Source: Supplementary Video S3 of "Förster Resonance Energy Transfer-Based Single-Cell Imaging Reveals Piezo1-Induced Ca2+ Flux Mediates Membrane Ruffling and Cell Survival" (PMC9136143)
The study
The authors use fluorescent biosensors and live imaging of single cultured cells to study Piezo1, a mechanosensitive cation channel that passes calcium. They open it with a chemical agonist, Yoda1, and examine calcium, signalling and behaviour at the cell edge.

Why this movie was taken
It is one of seven movies comparing treatments. This one, labelled "3. Yoda1 + Piezo1 KD", shows an MCF-7 human breast cancer cell given shRNA to lower Piezo1 and kept in CO2-independent medium (calcium not removed) at 37°C. Yoda1 (1 µM) is added during filming; a "+ Yoda1" label is absent in the first frame and present in the last. Grey shows GFP-cortactin, an actin-associated protein used as a marker of membrane ruffles; brighter means more GFP signal. Single panel, widefield fluorescence. The printed clock runs from 00:00:00 to 00:31:30, read as h:min:s; about 64 distinct frames imply roughly 30 s between frames. No scale bar is visible in the frames supplied.

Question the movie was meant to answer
In a cell with reduced Piezo1, does the cell edge or the cortactin signal change after Yoda1 is added, and if so how, where and when?

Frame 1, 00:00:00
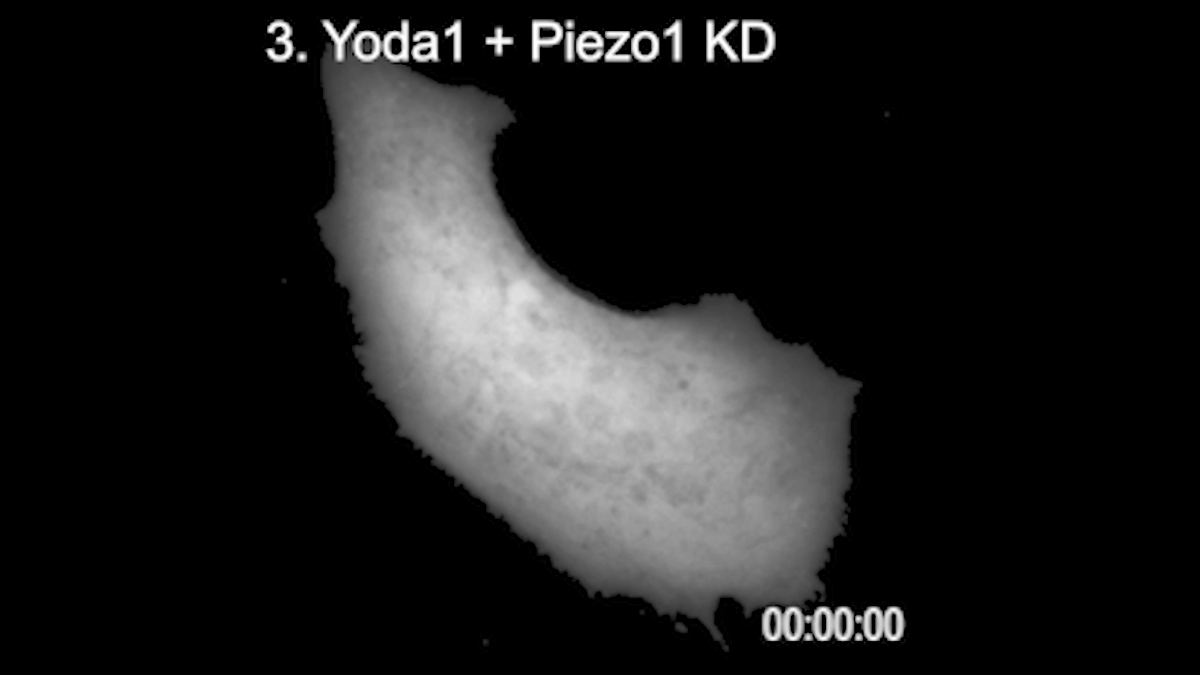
This MCF-7 cell has its GFP-cortactin mostly spread through the cytoplasm, with no bright band or folds at the margin that would mark active ruffling. Cortactin binds branched actin and the Arp2/3 complex that builds it, so in other cells it concentrates where actin polymerization pushes membrane into lamellipodia and ruffles. Piezo1 sits in the plasma membrane and opens under tension, admitting calcium that can reach regulators of actin and myosin. Yoda1 favours the open state without a mechanical push. With Piezo1 lowered by shRNA, the experiment asks whether Yoda1 still alters the edge; any response could come from residual channels or another target, since knockdown is rarely complete.

Yoda1 is not yet on, so this is the baseline. The cell is well spread and crescent-shaped. Its smooth concave side is probably an actin-bundled arc under tension between adhesions, while the outer side carries fine spikes and a few longer strands, perhaps retraction fibres or filopodia. The signal is strongest in the cell body and fades toward the margins, which in widefield largely follows cell thickness. Small dim spots are probably vesicles or organelles that exclude cortactin. A single frame cannot show whether any edge is advancing or retracting.

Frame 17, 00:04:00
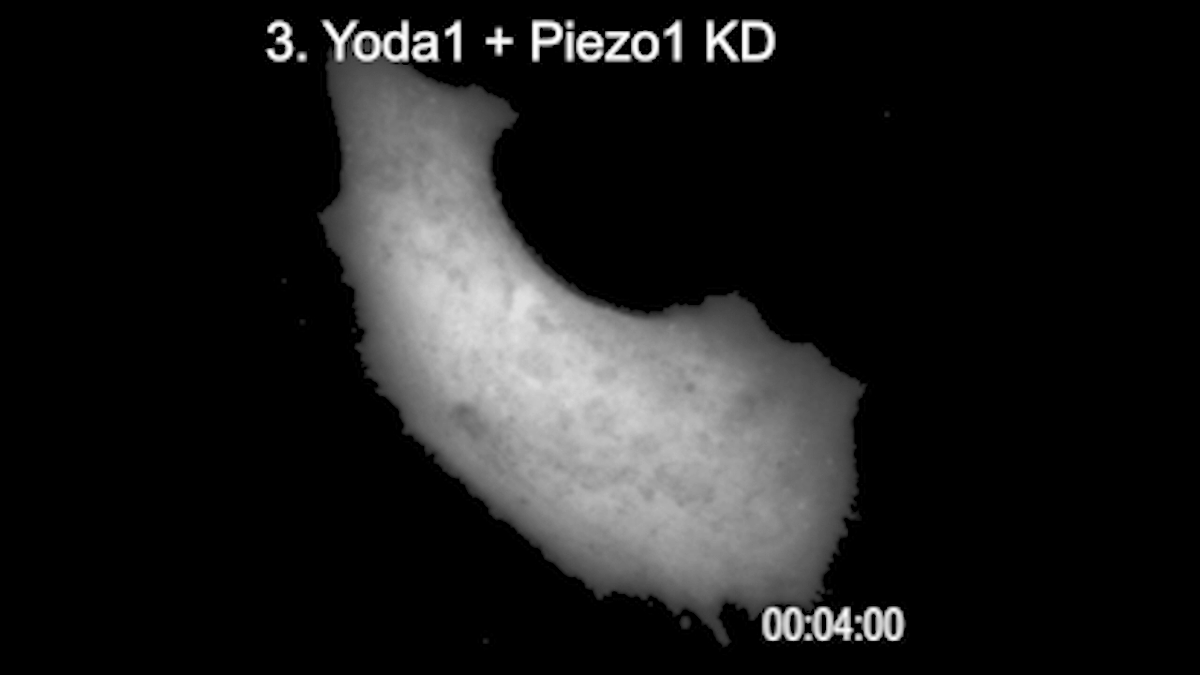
Still without Yoda1, the Piezo1-lowered cell holds an almost steady shape, so its resting edge is quiet. Cortactin gathers into no marginal band or ruffle over these four minutes, which suggests little branched-actin assembly is pushing membrane outward. The concave arc hardly moves, as expected if contractile actin there is balanced by adhesions at its ends. The outer flank draws in very slightly while the broad end opposite shifts outward by a similar small amount, which could be slow retraction and spreading or simply drift of the whole cell.

Inside, a patch near the outer flank loses signal progressively from about two minutes, probably because organelles or a vacuole displace cortactin-containing cytoplasm, or because the cell thins there. Faint bright puncta also become visible in the thinner ends; these may be small actin patches or cortactin-bearing vesicles, but GFP alone cannot distinguish them. Because both changes precede the drug, they set the background against which any Yoda1 response must be judged.

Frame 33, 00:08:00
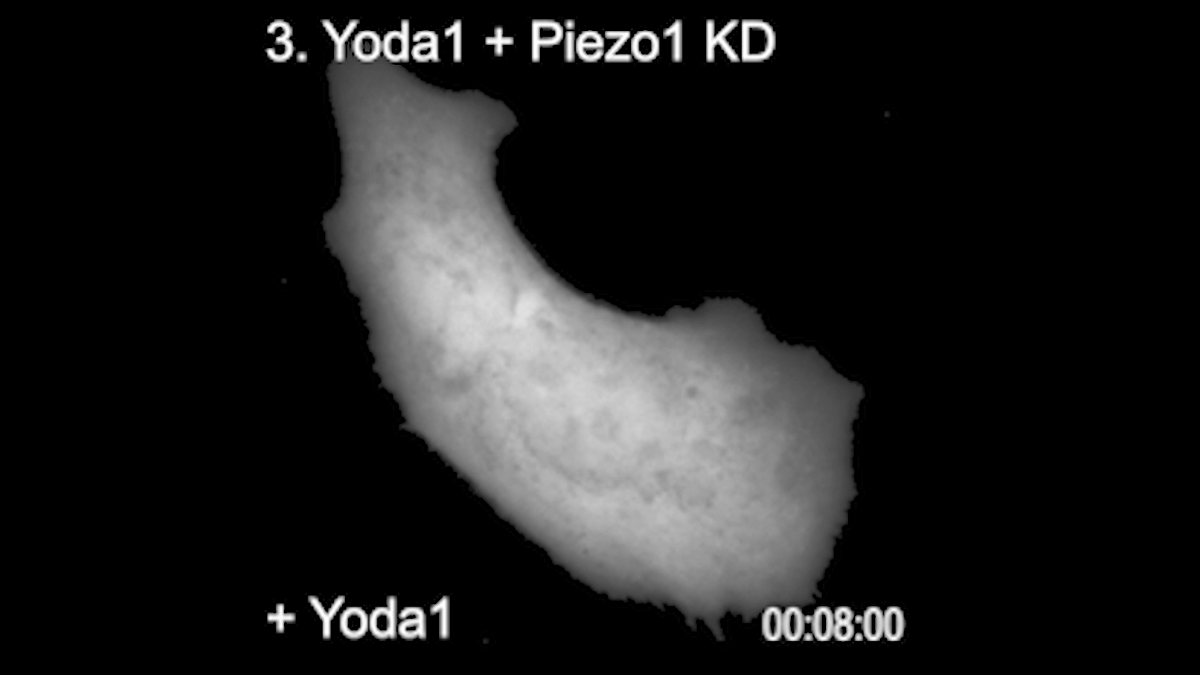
Three minutes or so after Yoda1 was added (its label is on by 00:05:00), the Piezo1-lowered cell has not begun to ruffle, but it is drawing itself in. GFP-cortactin stays cytoplasmic and no bright band or fold forms at the margin. In other breast cancer cells Yoda1 raises calcium rapidly [PMC9016622], and in cardiac fibroblasts Piezo1 knockdown cuts that calcium entry roughly in proportion [PMC6873183]. The quiet margin therefore fits too few channels to drive actin assembly, although calcium is not reported here. The paper's Yoda1 cell without knockdown is just starting to protrude at this clock time.

The outer flank recedes faster than before the drug while the concave arc holds, and the broad end edges inward with fewer spikes. Cell area, falling about 0.1% a minute at baseline, falls about 0.5% a minute from 00:05:30. Summed GFP stays nearly constant, so the cell is probably contracting and thickening slightly rather than losing protein. The timing suits a weak calcium-driven rise in actomyosin tension through residual channels, but the disturbance of adding the drug or spontaneous retraction would look the same.

The low-signal patch near the flank darkens until about 00:05:00, then fades and shifts, which favours a moving organelle or vacuole over lasting local thinning.

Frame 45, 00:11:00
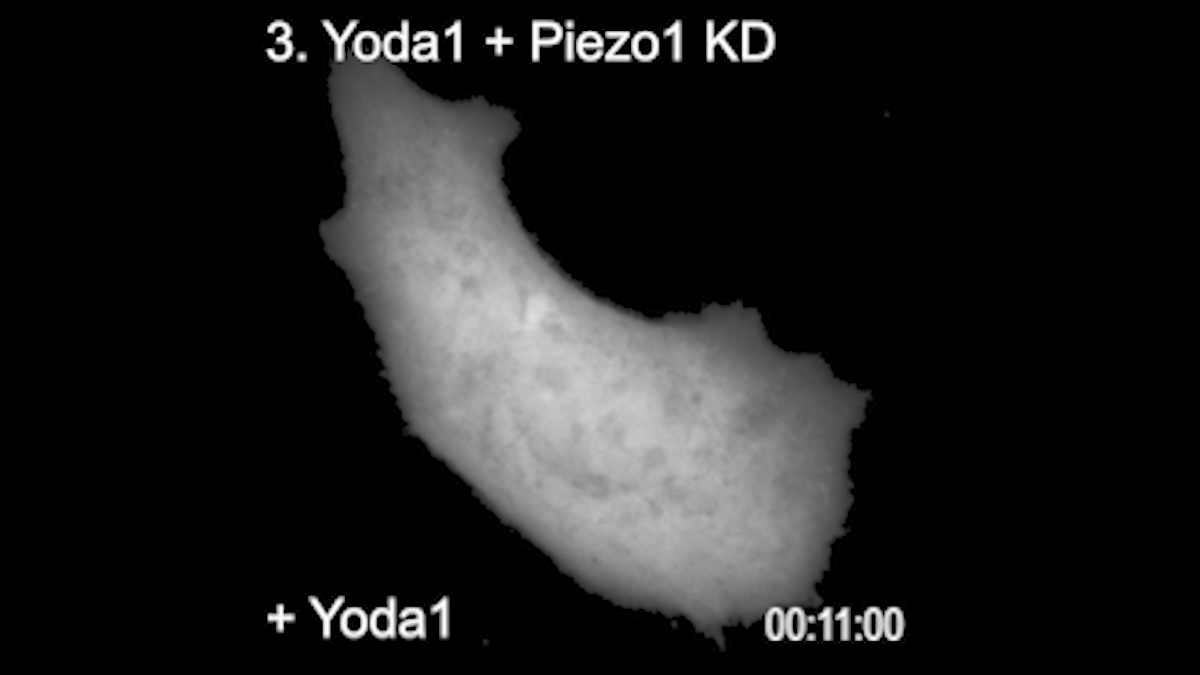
Six minutes or more into Yoda1, the Piezo1-lowered cell still builds no ruffles: GFP-cortactin stays cytoplasmic, with no band or fold at any edge. Instead it switches from shrinking to slow re-spreading. Its area bottoms out about 3% below the start at 00:09:00 to 00:09:30, then begins to rise. The outer flank keeps drawing in while the concave arc, steady until now, starts edging outward, so the cell's narrow waist shifts toward the concave side. The lobes at its ends do not travel with it, which argues against drift of the whole cell as the cause.

The lobe on the outer flank stays in place and sharpens as the edge beside it recedes, and corners at the broad end also become more angular. Probably adhesions pin these points while actomyosin tension pulls in the membrane between them.

The arc, smooth until now, gains tiny irregular bumps by about 00:10:30. Its advance suggests slackening tension or gentle local protrusion, but it carries no visible cortactin enrichment. A small contraction followed by recovery could be a weak response through residual channels or recovery from the disturbance of drug addition; one cell cannot separate them.

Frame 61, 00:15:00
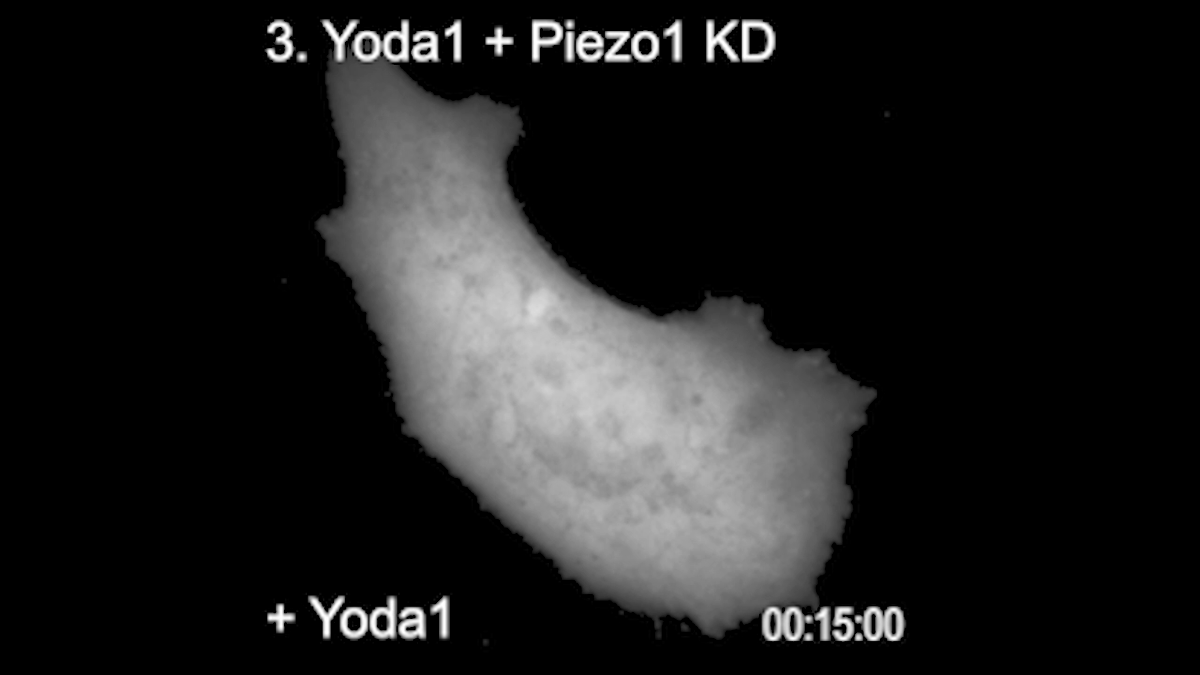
Ten minutes or so into Yoda1, the Piezo1-lowered cell still forms no broad ruffles, but it begins to gather GFP-cortactin into small local spots near its edge. They emerge between about 00:12:30 and 00:14:30, seven to nine minutes after the drug label, mainly at the broad end's concave-facing corner and the lobe beside it, with fainter ones in the flank lobe. They are probably branched-actin patches or cortactin-bearing vesicles. They form no continuous band, so they do not amount to ruffling.

Meanwhile the cell re-spreads, regaining about 2% of its area. The concave arc moves outward until about 00:13:00 and then pauses, while the outer flank, which had been receding, now holds. The lower margin near the broad end edges outward too, gradually taking in the base of the long spike there. From about 00:13:00 a new thin strand shows beyond this margin, first as dots and then joined to the cell. Because the edge behind it is not withdrawing, it is more likely an outgrowing filopodium or tether than a retraction fibre.

The corner and lobes facing the concave side become more jagged, which suggests small actin-driven protrusions. The compact bright patch beside the arc stays in place; it could be thicker cytoplasm or cortactin on internal membranes.

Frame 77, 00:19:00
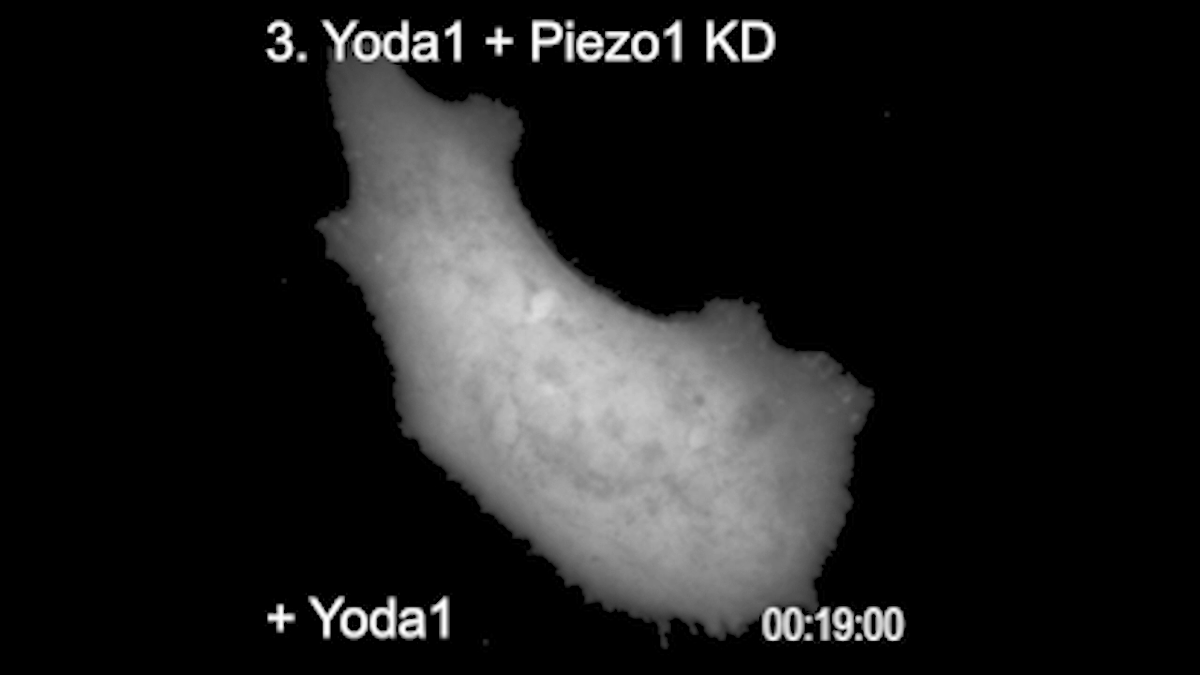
Around 13 to 14 minutes into Yoda1, the Piezo1-lowered cell strengthens its local cortactin accumulations but still raises no broad ruffle. The broad end's concave-facing corner is most active. From about 00:15:30 a bright GFP-cortactin wedge forms on its shoulder and sends out a fine spike that lengthens until about 00:17:30. Short bright ridges replace it, and by 00:19:00 the shoulder is blunt, with discrete puncta left behind. Cortactin at the spike's base fits a small branched-actin patch feeding a filopodium, though vesicles could make some of the spots.

At 00:18:00 to 00:18:30 spikes and puncta also stand out in the flank lobe, the narrow end and the lobe beside the arc, all together, while interior detail softens. A brief focal shift toward the substrate probably reveals thin structures already there, so this minute is not a cell-wide burst. The corner's puncta persist outside it and are genuine.

Meanwhile the narrow waist continues shifting toward the concave side. The strand beyond the lower margin lengthens and stays attached, as an outgrowing process would. The local activity could reflect residual Piezo1, but spontaneous edge dynamics explain it equally well.

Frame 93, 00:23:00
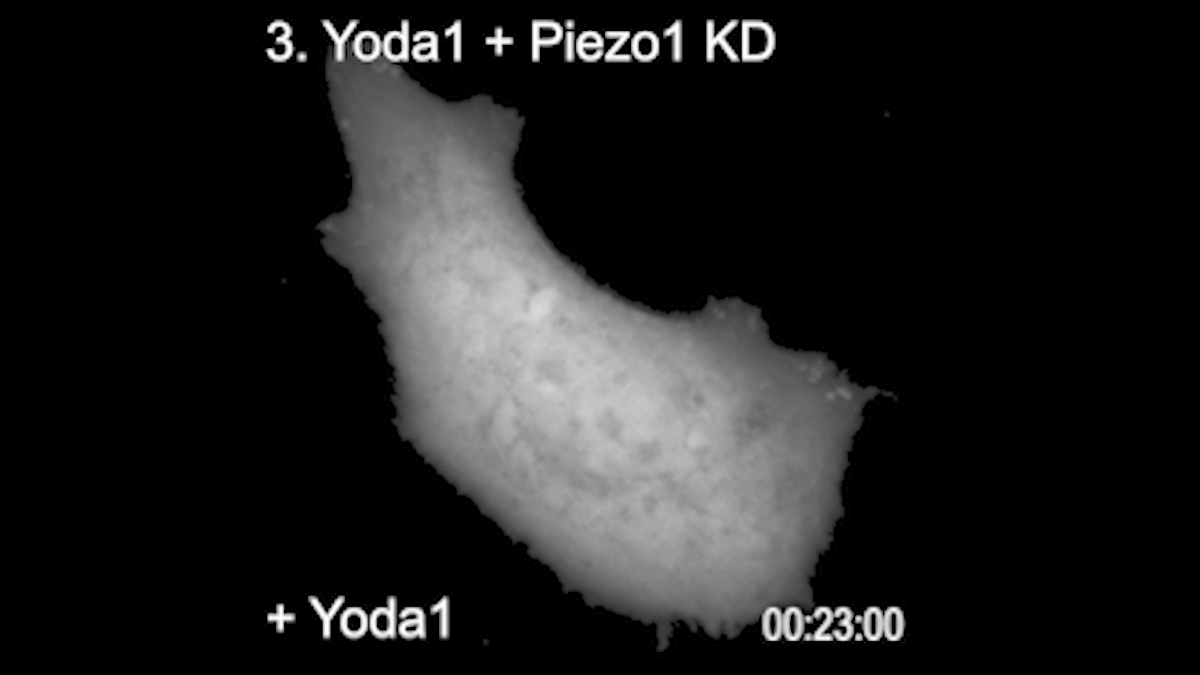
About 18 minutes into Yoda1, the Piezo1-lowered cell concentrates its edge activity at the broad-end corner and still raises no broad ruffle. GFP-cortactin puncta there become brighter and more clustered from about 00:19:30 and persist to 00:23:00 while interior detail stays visible, so a focal shift alone is now a poor explanation. They are probably branched-actin patches, though cortactin-bearing vesicles remain possible.

Between 00:21:30 and 00:22:00 the corner puts out a thin, beaded process that lasts to the end of the interval. It reaches beyond the corner's earlier tip, so it is not simply a retraction fibre left behind; a filopodium or membrane tether is likelier. The adjacent side of the broad end meanwhile draws in slightly, sharpening the corner.

Smaller bright spots also appear in the neighbouring lobe and narrow end, while the arc and outer flank barely move. Such confined activity, this long after the drug, still cannot be assigned to residual Piezo1 rather than spontaneous probing.

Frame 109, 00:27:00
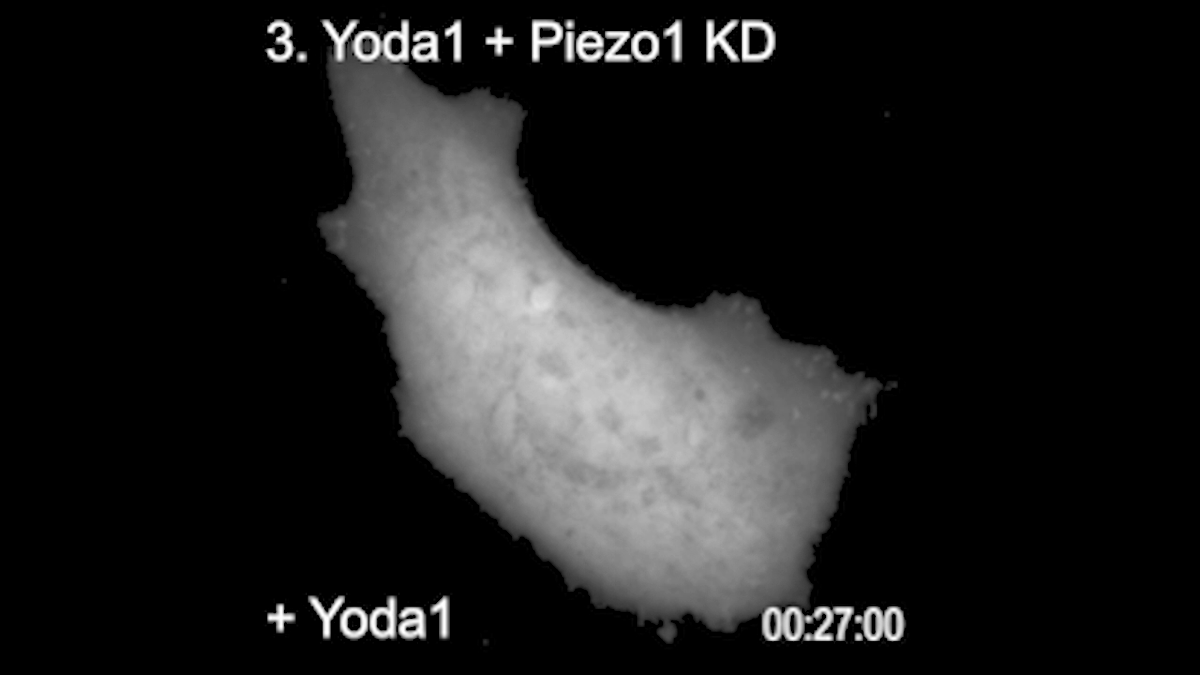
About 22 minutes into Yoda1, the Piezo1-lowered cell is still probing locally rather than ruffling, and its corner processes turn over within minutes. The broad-end process swings from pointing outward at 00:23:00 to hanging along the corner's adjacent side by 00:26:00, where its remnants still show as short strands at 00:27:00. From 00:26:30 a second process starts at the same corner; the separate-looking dot beyond it is probably its tip, past a stretch too thin to register. Such swinging and replacement fits filopodia or membrane tethers. The nearby GFP-cortactin puncta become fainter rather than merging into a band, while those in the flank lobe become more prominent, as expected if small actin patches disperse and reform or vesicles move.

At 00:25:00 fine spikes sharpen at the flank lobe and narrow end together and have mostly gone 30 seconds later. A brief focal change could contribute, so this is weak evidence for a coordinated burst.

The slow creep toward the concave side continues: the arc edges outward while the outer flank recedes. The strand beyond the lower margin thickens and rounds into a blob, probably a process filling with cytoplasm while its tip stays anchored. Scattered turnover without a sustained cortactin band looks more like probing than a ruffling response, though residual Piezo1 cannot be excluded.

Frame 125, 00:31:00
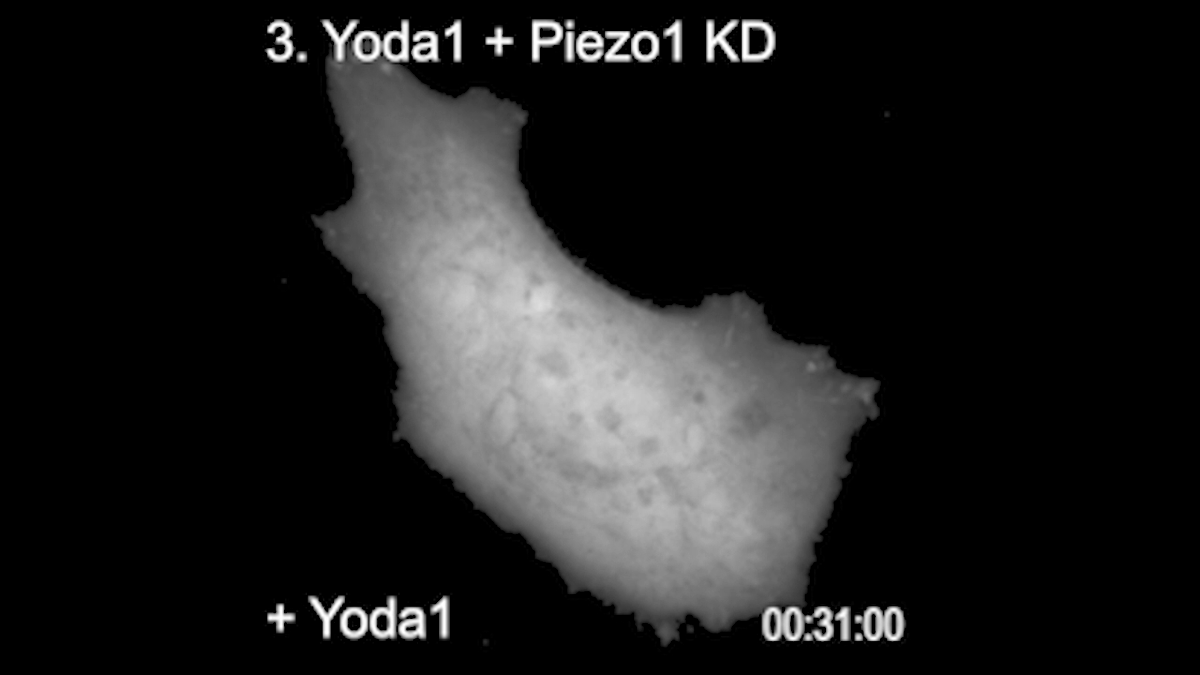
About 26 minutes into Yoda1, the Piezo1-lowered cell still forms no broad ruffle, and its slow creep toward the concave side has nearly stalled: arc and outer flank hold, probably with adhesion and contractility balanced.

Activity stays at the corners. The broad-end process is continuous at 00:27:30, shortens into a blunt knob by 00:28:30 to 00:29:00, and then hooks downward by 00:30:00, as if a filopodium or tether were being reabsorbed. GFP-cortactin puncta brighten again beside it from about 00:29:00, suggesting recurring small actin patches, though vesicles remain possible. Several lobes look spiky together at 00:27:30 and 00:30:00, when interior detail dims, so focus probably contributes to those two moments. The flank lobe ends the interval sharpened to a point.

This cell therefore shows local, recurring edge probing without a broad ruffling response. In the paper's Yoda1 cell without knockdown, cortactin-rich ruffles begin about three minutes after the label and area grows by about 15%. The contrast fits a need for ample Piezo1, but one cell per condition without a calcium readout cannot prove it.

